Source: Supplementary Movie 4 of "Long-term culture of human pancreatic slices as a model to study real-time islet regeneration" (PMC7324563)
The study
The authors cut living human donor pancreas into slices about 120 µm thick and culture them on oxygen-permeable perfluorocarbon (PFC) membranes or on standard transwells. They then compare the tissue's survival and its endocrine and exocrine function.

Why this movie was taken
It is part of the functional tests on slices kept for 10 days on a PFC membrane. The slice was loaded with the calcium dye Fluo-4 AM, which is brighter when cytosolic calcium rises, and imaged by confocal microscopy. The single field contains an islet (endocrine tissue) and surrounding exocrine tissue. During the recording the slice is exposed to two stimuli: KCl (high potassium) and carbachol (an acetylcholine agonist). The frames do not mark when each is applied. Intensity is in false colour, from dark blue (low) through purple and orange to yellow and white (high). The printed clock runs from 00:00 to 13:20, read here as min:s, so about 8 s per frame over 101 frames. No scale bar is shown.

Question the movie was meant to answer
Does calcium change in the islet and in the exocrine tissue during the recording, when, and in which cells?

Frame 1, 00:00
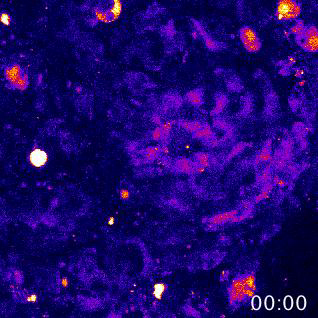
This slice holds two secretory tissues that both use cytosolic calcium to trigger release, but raise it by different routes. The rounded cluster of moderately Fluo-4-bright cells, arranged in curved cords, is probably the islet, and the dimmer tissue around it probably exocrine acini; without endocrine or acinar markers this rests on architecture alone. In islet cells, high KCl depolarizes the membrane directly, bypassing glucose metabolism and KATP channels, so voltage-gated calcium channels open and calcium enters, driving hormone exocytosis. Acinar cells largely lack those channels. Carbachol instead acts on their muscarinic M3 receptors, and Gq, phospholipase C and IP3 release calcium from the ER, driving enzyme secretion; human beta cells also carry muscarinic receptors. The two stimuli therefore test whether each pathway survived ten days in culture.

The slice now appears to be at rest, presumably before either stimulus. Most islet cells hold low to modest signal and the surrounding tissue is lower still, although differences in dye loading and depth could produce that contrast as easily as calcium. The few isolated, very bright cells, including a saturated round one away from the islet, are probably damaged cells that have lost calcium control or overloaded with dye. One frame cannot show whether they are active; responses must be judged as change within each cell.

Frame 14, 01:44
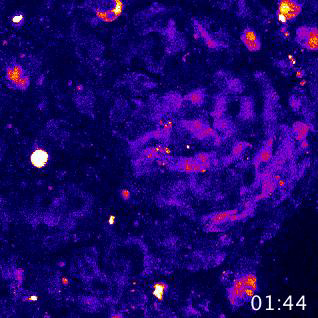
The slice is at rest but not silent: single cells raise calcium on their own, with no coordinated rise in either tissue through 01:44. In the presumed acini, a cell-sized patch roughly doubles its Fluo-4 signal at about 00:32 and others brighten near 00:56 and 01:20, each fading within about half a minute while neighbours hold steady. Such unsynchronised flashes are what spontaneous calcium release from the ER would give; in mouse pancreas slices about half of acinar cells oscillate without stimulation (PMC9165796). They suggest that these cells kept working calcium stores through ten days of culture.

A curved cell at the islet's outer edge does the same, about doubling its signal between 01:04 and 01:28 and returning by 01:52. It brightens in place while its neighbours stay level, so a calcium transient is likelier than a focal shift; whether it is endocrine, vascular or stromal cannot be told. KCl would be expected to depolarize excitable islet cells almost together, and carbachol to raise calcium across responsive acini. Neither happens, so this interval serves as a baseline.

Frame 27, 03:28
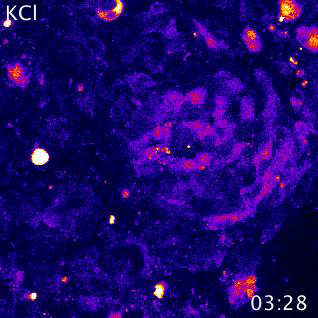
The slice has now been switched to KCl, with the label on from 03:04, but the islet has not yet answered. Depolarization should open voltage-gated calcium channels within seconds of potassium reaching the cells, and it should do so across many cells at once. Instead, the cords keep their baseline Fluo-4 level at 03:28, and the presumed acini remain dim. With only about 25 s since the label, the likeliest reason is that potassium is still filling the chamber and diffusing into the thick tissue; loss of excitability in culture cannot be excluded yet.

Before the switch, single cells again signal on their own. A small patch beside an elongated exocrine cell doubles at about 01:52 and fades within half a minute. One cell at the islet's outer edge rises by about half around 01:36, holds for some 40 s, then decays back to rest over the next minute. KCl caused neither event, and their isolation fits spontaneous calcium transients.

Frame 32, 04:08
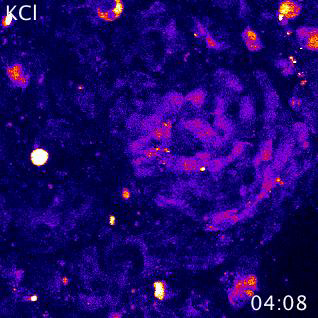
Islet cells now begin to take up calcium in KCl. By 04:08, about a minute after the label came on, Fluo-4 signal steps up in several inner cords, chiefly on the side facing away from the curved outer edge and along the lower cord; the cells gaining most are about 30% above their resting level, and the rise is still climbing. This is what depolarization opening voltage-gated calcium channels would give. The presumed acini keep their slow downward drift, probably bleaching, which fits their lack of these channels and argues against a general rise in signal.

The delay of about a minute probably reflects potassium filling the chamber and tissue. The curved cell at the islet's outer edge flashes again at about 03:44 and is fading by now, but it did the same at rest, so KCl need not be the cause. The tissue moves briefly at 03:52, which could add to the change, yet movement alone does not readily explain a gain confined to islet cells.

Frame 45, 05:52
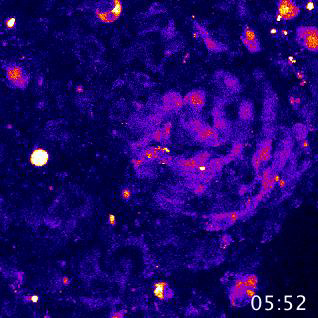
The islet mounts a clear calcium response to KCl and sustains it. In several inner cords, on the side away from the curved outer edge, along the lower cord and in an inner arc, Fluo-4 signal rises steeply between 04:08 and 04:24 and peaks from about 04:16 to 05:36, with single cells gaining roughly 50 to 90%; averaged over the whole islet, the gain is only about 8%. Depolarized endocrine cells admitting calcium through voltage-gated channels explain the size, place and timing. The inner cells rise almost together, as a shared depolarization predicts, while a cell at the upper edge and another near the outer strip join nearly a minute later. Parts of the outer strip do not change, so responders are a subset: the rest may be non-excitable, out of potassium's reach or poorly loaded.

The presumed acini show no rise, only the slow decline that was already under way, which makes movement or a display change an unlikely cause. The label goes off between 05:28 and 05:36, yet the responding cells are still high at 05:52, probably because potassium washes out slowly.

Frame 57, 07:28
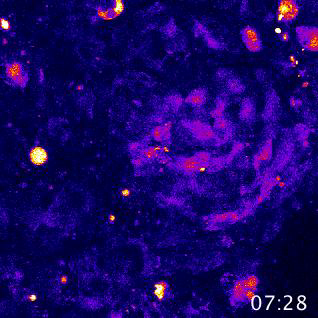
The islet recovers slowly from KCl. The cells that gained calcium lose it gradually after 05:36: one inner-left group is half recovered by 05:28, others by about 06:16, and the lower cord and inner arc only after 07:12. As potassium washes out, cells repolarize, voltage-gated channels close, and pumps return calcium to the ER and out of the cell. The slow, uneven fall probably reflects slow washout from the tissue more than slow pumping, since single cells at rest cleared their transients within tens of seconds.

The final step at 07:28 is different. Islet and presumed acini both dim by about 4% in one frame, and the round, probably damaged cell drops below saturation, while some other isolated cells look fuller or brighter. Opposite changes in neighbouring cells at one moment point to a focal or tissue shift, so this step should not be counted as calcium clearance.

The presumed acini otherwise only drift slowly down, with no sign yet of a carbachol-like rise.

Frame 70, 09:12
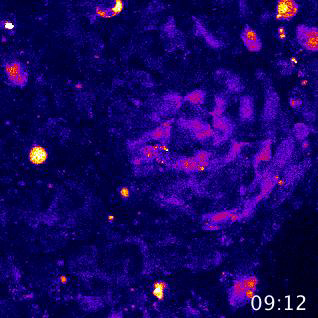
The islet completes its recovery from KCl, and the slice settles into a second baseline. The cells that had gained calcium lose the last of their excess by about 08:20 and then stay close to their pre-KCl Fluo-4 level, so the rise was reversible: the cells could clear the calcium that entered, and they were not simply injured by potassium.

After that, neither tissue shows a coordinated change through 09:12, with no stimulus label on. The round, probably damaged cell stays just below saturation, and both tissues stay below their levels before 07:28, which fits a lasting change in focus or light collection at that moment. The presumed acini also keep drifting down slowly, as dye loss or bleaching would cause, so any carbachol response must be judged against this lower baseline, not the opening one.

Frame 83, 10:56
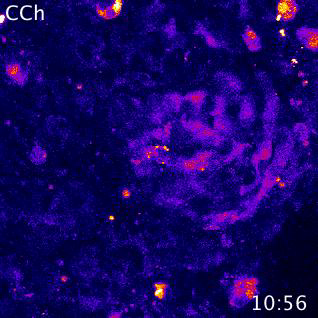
Carbachol is now on, with the label from 10:00, and the presumed acini are only just beginning to brighten at 10:56. Once it reaches M3 receptors, IP3-driven release from the ER normally raises acinar calcium within seconds to tens of seconds. The lag of almost a minute is close to the one seen with KCl, so the time for solution to reach the cells probably sets both. Islet cells vary no more than they did at rest.

Before the label, the patch beside the elongated exocrine cell flashes again at 09:28, as it did at 01:52, so its spontaneous signalling persists.

The largest single change is in the round, probably damaged cell, which loses most of its Fluo-4 signal between 09:28 and 10:24 while keeping its outline and position. The fall begins before the label and neighbouring cells hold steady, so membrane failure and dye leakage is likelier than carbachol or a focal shift.

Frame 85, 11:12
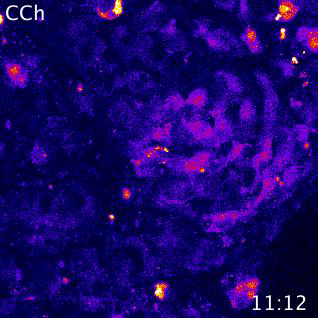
The presumed acini answer carbachol. Between 10:56 and 11:12, Fluo-4 signal rises above, beside and below the islet almost together, passing half its eventual height at about 11:04 in each region. The average gain is already about 12%, and single cell-sized patches gain 50% or more. A fast, shared rise outside the islet is what M3 receptors, Gq and IP3-driven release from the ER would give, and the minute since the label came on is probably delivery time. Some of the patches are the same sites that flashed on their own at rest, such as the one beside the elongated cell above the islet, so the rise occurs in cells already known to signal and is not simply new cells entering focus.

The islet changes much less, by about 3% on average, and its strongest KCl responders, along the lower cord, do not rise. The two stimuli therefore act on largely different cells, which supports reading the cluster as islet and the surroundings as acini.

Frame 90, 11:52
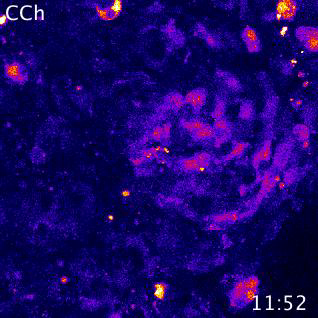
The acinar calcium response peaks and is already more than half over. Fluo-4 signal across the presumed acini is highest at 11:20 to 11:28, about 16% above its level before carbachol on average and 50 to 90% in the most responsive patches, then falls to about 7% by 11:52 although the carbachol label is still on. IP3 empties the ER faster than it refills, and pumps clear the released calcium, so an early peak that decays under continued agonist is expected; receptor desensitization could contribute. In mouse slices, a high acetylcholine dose likewise gives acinar cells one distinct spike and then abolishes their oscillations (PMC8305080).

The islet rises later and less: its mean gain peaks at about 10% at 11:36. Some upper and inner-left cells brighten by 20 to 45%, while the lower cord, which responded strongly to KCl, stays flat. Muscarinic receptors on some islet cells could produce this, as could signals from stimulated neighbours, but a slight focal change that sharpens the cords is also possible, so an islet response remains uncertain.

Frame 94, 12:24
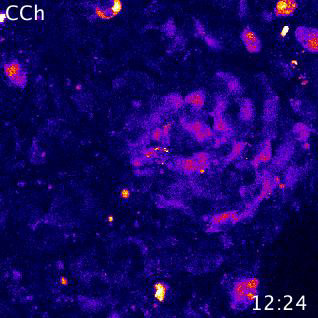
The acinar response ends while the carbachol label is still on. Fluo-4 signal in the presumed acini falls back to its level before the rise by about 12:16, so the whole event lasts little more than a minute, and cells that peaked together also recover together. In acinar cells, continued muscarinic stimulation can instead give repeated IP3-driven spikes or, after the first peak, a plateau fed by store-operated entry. Neither appears here, so the ER was probably emptied once and calcium pumped out without enough entry to hold a plateau; desensitized receptors, or carbachol leaving the chamber earlier than the label suggests, would also fit.

The islet's smaller gain fades as well, from about 8% at 11:52 to about 4% at 12:24, with small, unsynchronised flicker in the central cords. It therefore follows the acinar response with a short lag, and whether it is calcium or focus remains open.

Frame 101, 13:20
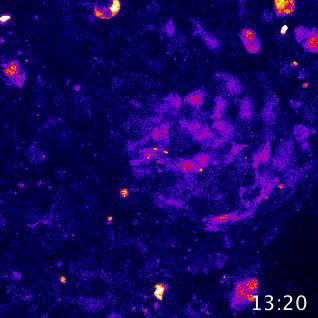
Both tissues end the recording at rest, with no further change when the carbachol label goes off at 12:32. The presumed acini had already cleared their calcium, so withdrawal has nothing left to reverse, and they only continue the slow decline that probably reflects bleaching or dye loss. The islet cords drift down slightly too, without a shared step, and small movements keep altering the outer strip.

Across the movie, the two tissues respond separately. KCl raised calcium for minutes in a subset of inner islet cells and not in the presumed acini, as voltage-gated entry predicts. Carbachol gave a brief, widespread rise in the presumed acini, as receptor-driven release predicts, with at most a small, uncertain rise in the islet. Both routes therefore still worked after ten days in culture, although not every cell responded and the acinar response was not sustained.

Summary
Islet cells and acinar cells both use cytosolic calcium to trigger secretion. KCl depolarizes islet cells and opens voltage-gated calcium channels; carbachol acts on muscarinic receptors, and IP3 releases calcium from the ER, chiefly in acini. Tissue identity rests on architecture, now supported by which cells answer which stimulus.

At baseline there is no coordinated change, but single cells flash on their own for tens of seconds. The KCl label is on from 03:04 to 05:28. From about 04:08, several inner islet cords gain Fluo-4 signal, by roughly 50 to 90% in single cells and 8% over the whole islet, while the presumed acini only drift down. The cells stay high through the label and recover by about 08:20. A field-wide dimming at 07:28 is probably a focal or tissue shift.

The carbachol label is on from 10:00 to 12:24. The presumed acini rise from 10:56, peak at 11:20–11:28, about 16% up on average and 50 to 90% in the most responsive patches, and are back by about 12:16, before the label goes. Both tissues end at rest.

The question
Yes: calcium changes in both tissues, at different times and in different cells. Under KCl, responders are a subset of islet cells, in the inner cords on the side away from the curved outer edge, the lower cord and an inner arc; compare 03:04 with 05:12 and 09:12. Under carbachol, responders are spread through the presumed acini around the islet; compare 10:48 with 11:20 and 12:24. This agrees with the authors' caption, which reports that only the islet responds to KCl and only the exocrine tissue to carbachol. A small islet gain of about 10% at 11:36 follows the acinar peak, but a focal change could explain it. Both responses lag their labels by about a minute, probably delivery time. The changes are faint in this display, so non-responding cells cannot be called dead, and absolute calcium levels cannot be read.

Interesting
1. The round cell stays bright for minutes, drops below saturation at 07:28 together with the rest of the field, then loses most of its signal between 09:28 and 10:24, leaving a faint outline. The later loss probably marks membrane failure and dye leakage (moderate confidence); calcium clearance is possible. Propidium iodide with a calcium-insensitive dye would separate them.

2. Single sites flash without any drug. A patch beside an elongated cell above the islet doubles at 01:52 and 09:28, and other exocrine sites flash near 00:32, 00:56 and 01:20; several of these sites rise again together under carbachol. Carbachol may therefore synchronise cells that already release calcium spontaneously, as about half of acinar cells do in mouse slices (PMC9165796) (moderate confidence). Atropine and faster imaging, with an acinar marker, would test this.

3. Tiny bright specks persist along one inner islet cord from 00:00 to 13:20. They could be lipofuscin, which accumulates in ageing human beta cells (PMC9534504), or dye trapped in organelles (low to moderate confidence). Imaging unloaded slices, with spectral scans and insulin staining, would distinguish these.

